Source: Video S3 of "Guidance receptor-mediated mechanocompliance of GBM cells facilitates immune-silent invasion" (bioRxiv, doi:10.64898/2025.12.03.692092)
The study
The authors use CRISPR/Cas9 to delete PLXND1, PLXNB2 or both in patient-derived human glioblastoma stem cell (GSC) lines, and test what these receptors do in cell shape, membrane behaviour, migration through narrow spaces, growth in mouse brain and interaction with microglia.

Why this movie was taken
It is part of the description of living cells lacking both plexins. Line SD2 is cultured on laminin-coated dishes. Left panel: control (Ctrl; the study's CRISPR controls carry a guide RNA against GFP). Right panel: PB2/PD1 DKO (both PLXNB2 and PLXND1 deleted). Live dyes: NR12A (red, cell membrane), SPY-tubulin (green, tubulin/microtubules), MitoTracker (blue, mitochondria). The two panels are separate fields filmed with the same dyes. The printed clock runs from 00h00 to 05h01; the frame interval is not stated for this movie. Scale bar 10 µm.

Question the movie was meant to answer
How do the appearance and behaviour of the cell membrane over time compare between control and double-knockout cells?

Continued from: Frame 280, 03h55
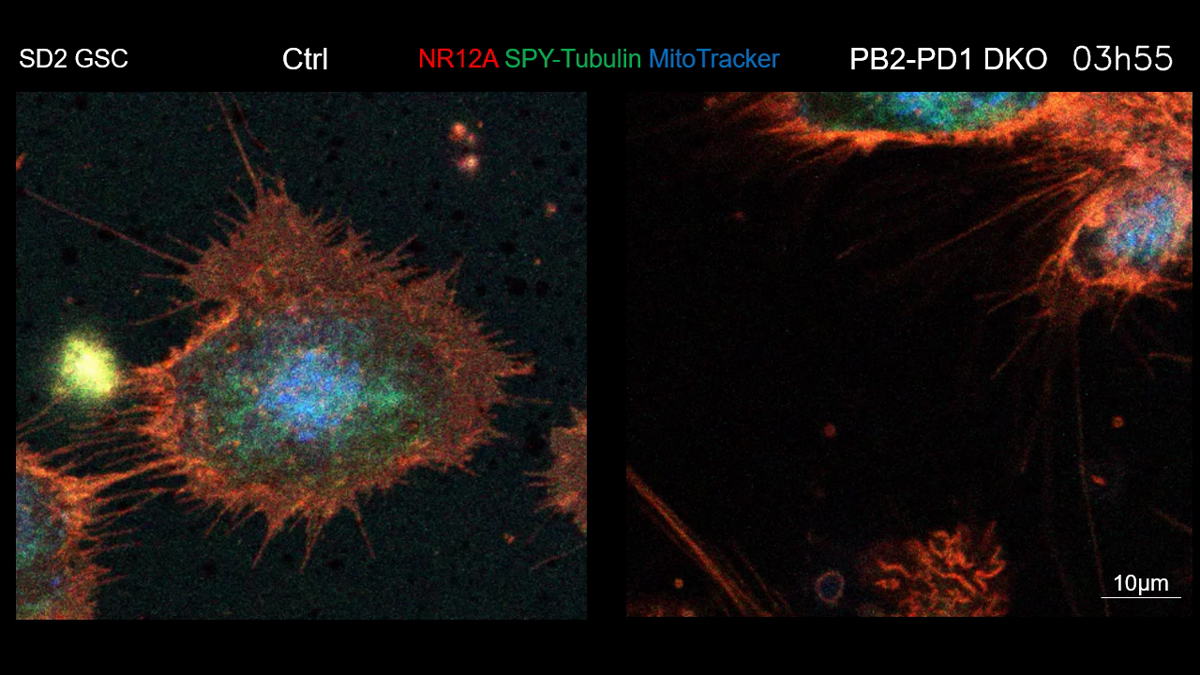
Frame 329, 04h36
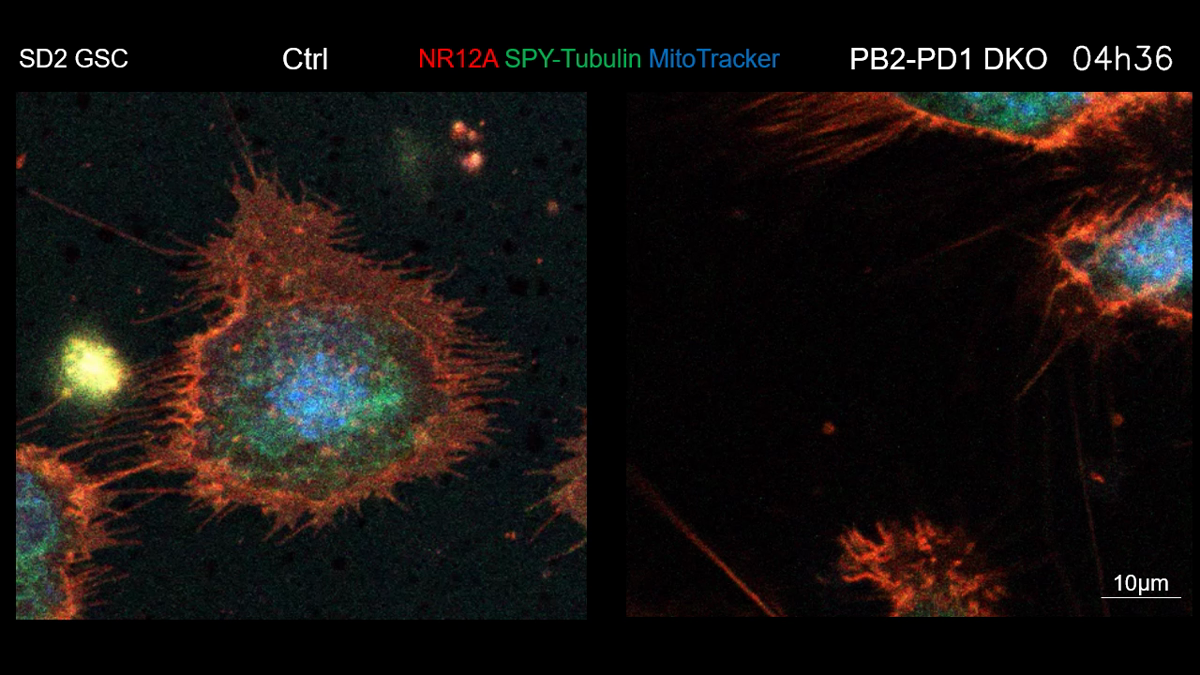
The double-knockout cell is separating from its upper neighbour while its membrane pocket shrinks. The NR12A-rich bridge between them thins from about 04h15, leaving a dark gap crossed by straight fibres; contraction of both cells against laminin anchors probably pulls it apart. The pocket divides into chambers by 04h00, then narrows, with tubulin signal filling much of its former space by 04h20. Small chambers remain at the pointed flank. This reversal weakens the large-vacuole idea somewhat: cytoplasm flowing beneath a membrane arch fits well, though a shrinking macropinosome remains possible. Late in the interval, the upper cell also retracts a flank into radial fibres.

The lower mutant cell's folds sweep over a neighbouring object. Its loops reach sideways by 04h25 to a membrane-rimmed vesicle about 4 µm wide that had lain on the substrate for hours; at 04h30 folds cover it, and by 04h36 it is gone and the loops have bunched into a radiating cluster on that side. The folds may have engulfed it, as phagocytic or macropinocytic ruffles would, or merely dislodged it.

The control cell draws in its flanks, losing roughly a tenth of its spread area and leaving a comb of fibres, probably retraction fibres, and longer links to its lower neighbour. This renewed shrinkage also produces no collar, so retraction alone does not explain the mutant folds.

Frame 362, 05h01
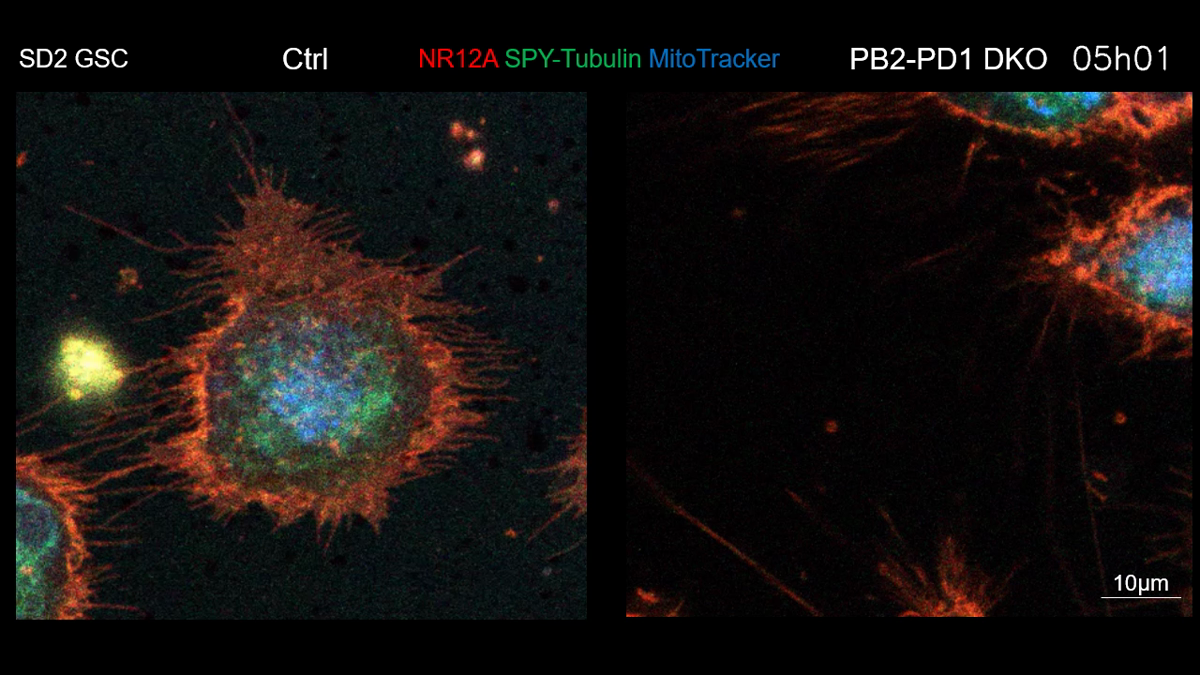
The double-knockout cells end the movie still reshaping their membrane, and the separation I described is partly reversing. From 04h46 the upper cell's margin fills with dense, looping membrane around dark gaps, then extends toward its neighbour. The neighbour also sends folded membrane into the gap by 05h01, so protrusion has resumed, probably actin-driven. Its residual chambers give way to a mesh of short folds around the pointed flank. That fits rearranging surface folds better than one stable vacuole, though uptake is not excluded.

The lower mutant cell keeps its winding structures until 04h41, packs them into a tuft by 04h46, then withdraws from view, leaving mostly straight, probably laminin-anchored fibres. Its folds therefore leave with the cell rather than remaining on the substrate.

The control cell narrows its tail slightly and keeps its comb of fibres, while its rim becomes more ridged but not collared. Over five hours, then, both genotypes protrude and retract, but only the mutant cells repeatedly build large arrays of mobile folds. This is consistent with plexins supporting surface tension or membrane recycling, neither of which was measured here.

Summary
Glioblastoma stem cells spread by actin-driven protrusion on laminin, withdraw by contraction, and must keep their surface membrane flat, fold it or internalise it as they change shape. The control cell withdraws a flank within the first 30 minutes, then holds its spread area while reshaping its margin and tail until about 03h55. By 05h01 it is more compact, with a ridged rim and many straight fibres, probably retraction fibres. Its membrane folds only locally.

The double-knockout cell starts spread, with worm-like membrane on its lamella. It contracts toward its neighbour, carrying a collar of curls by 01h21. Long loops crowd its flank around 01h52 and thin out through 02h48. It rounds around a transient membrane-bounded pocket at 03h55, then extends folded membrane again by 05h01. Neighbouring mutant cells build similar arrays, one of them while its visible lamella grows. Another thins into a tubulin- and mitochondria-filled process by 00h30, which retracts after 03h09, mitochondria in its moving end. The folds may be active ruffles or slack membrane. Plexins may therefore restrain ruffling or support membrane tension, cortical attachment or recycling, but none of these, nor actin, was measured.

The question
Control membrane stays mostly smooth, with an even lamella, straight filopodia and retraction fibres; its few loops and ridges are small and local. Double-knockout membrane forms large populations of curved, looping structures that change within minutes, gather around the cell body, spread and thin out. The contrast is clearest at 00h00 and 01h21; 03h55 shows it in another mutant cell, and 02h23 shows that an array can shrink. Control retractions, at 00h30 and 05h01, produce no comparable array.

The movie answers the descriptive question clearly for these cells. It answers only partly for the genotypes: there is one field each, the mutant cell moves to the field's edge, and there is no rescue. In two companion fields of this line, controls also lack worm-like arrays, though one contracting control cell crowds thick ridges around its rim. It does not reveal mechanism.

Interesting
1. Mutant folds do not simply track shrinkage. On the central cell their resolvable length falls as its lamella shrinks, from about 250 µm at 00h00 to 90 µm at 01h21; on the lower cell they lengthen as its visible lamella grows, from 02h23 to 03h14. This fits active ruffling better than passive buckling of freed membrane, but crowded folds in the collar could not be counted. Imaging actin and Flipper-TR in many isolated cells, with Rac or Arp2/3 inhibition and wild-type and GAP-dead plexin rescue, would test it.

2. At 01h21 a smooth apron separates the collar from the mutant cell's edge. Folding may be zoned by retrograde flow or by regional membrane-cortex attachment. The zone is clear, but its cause is a guess. Imaging actin and phospho-ezrin, then expressing active ezrin or inhibiting myosin II, could separate these.

3. The folds may take things up. The pocket seen at 03h55 divides and narrows by 04h20, as tubulin signal fills much of its space; it could be a macropinosome or an extracellular gap beneath a membrane arch, and I slightly favour the arch. On the lower cell, folds cover a 4 µm vesicle at 04h30 and it is gone by 04h36, engulfed or dislodged. Fluorescent dextran or bead pulses with washout, volumetric imaging and correlative electron microscopy would distinguish these, and would show whether the curls are surface folds or internal tubules.

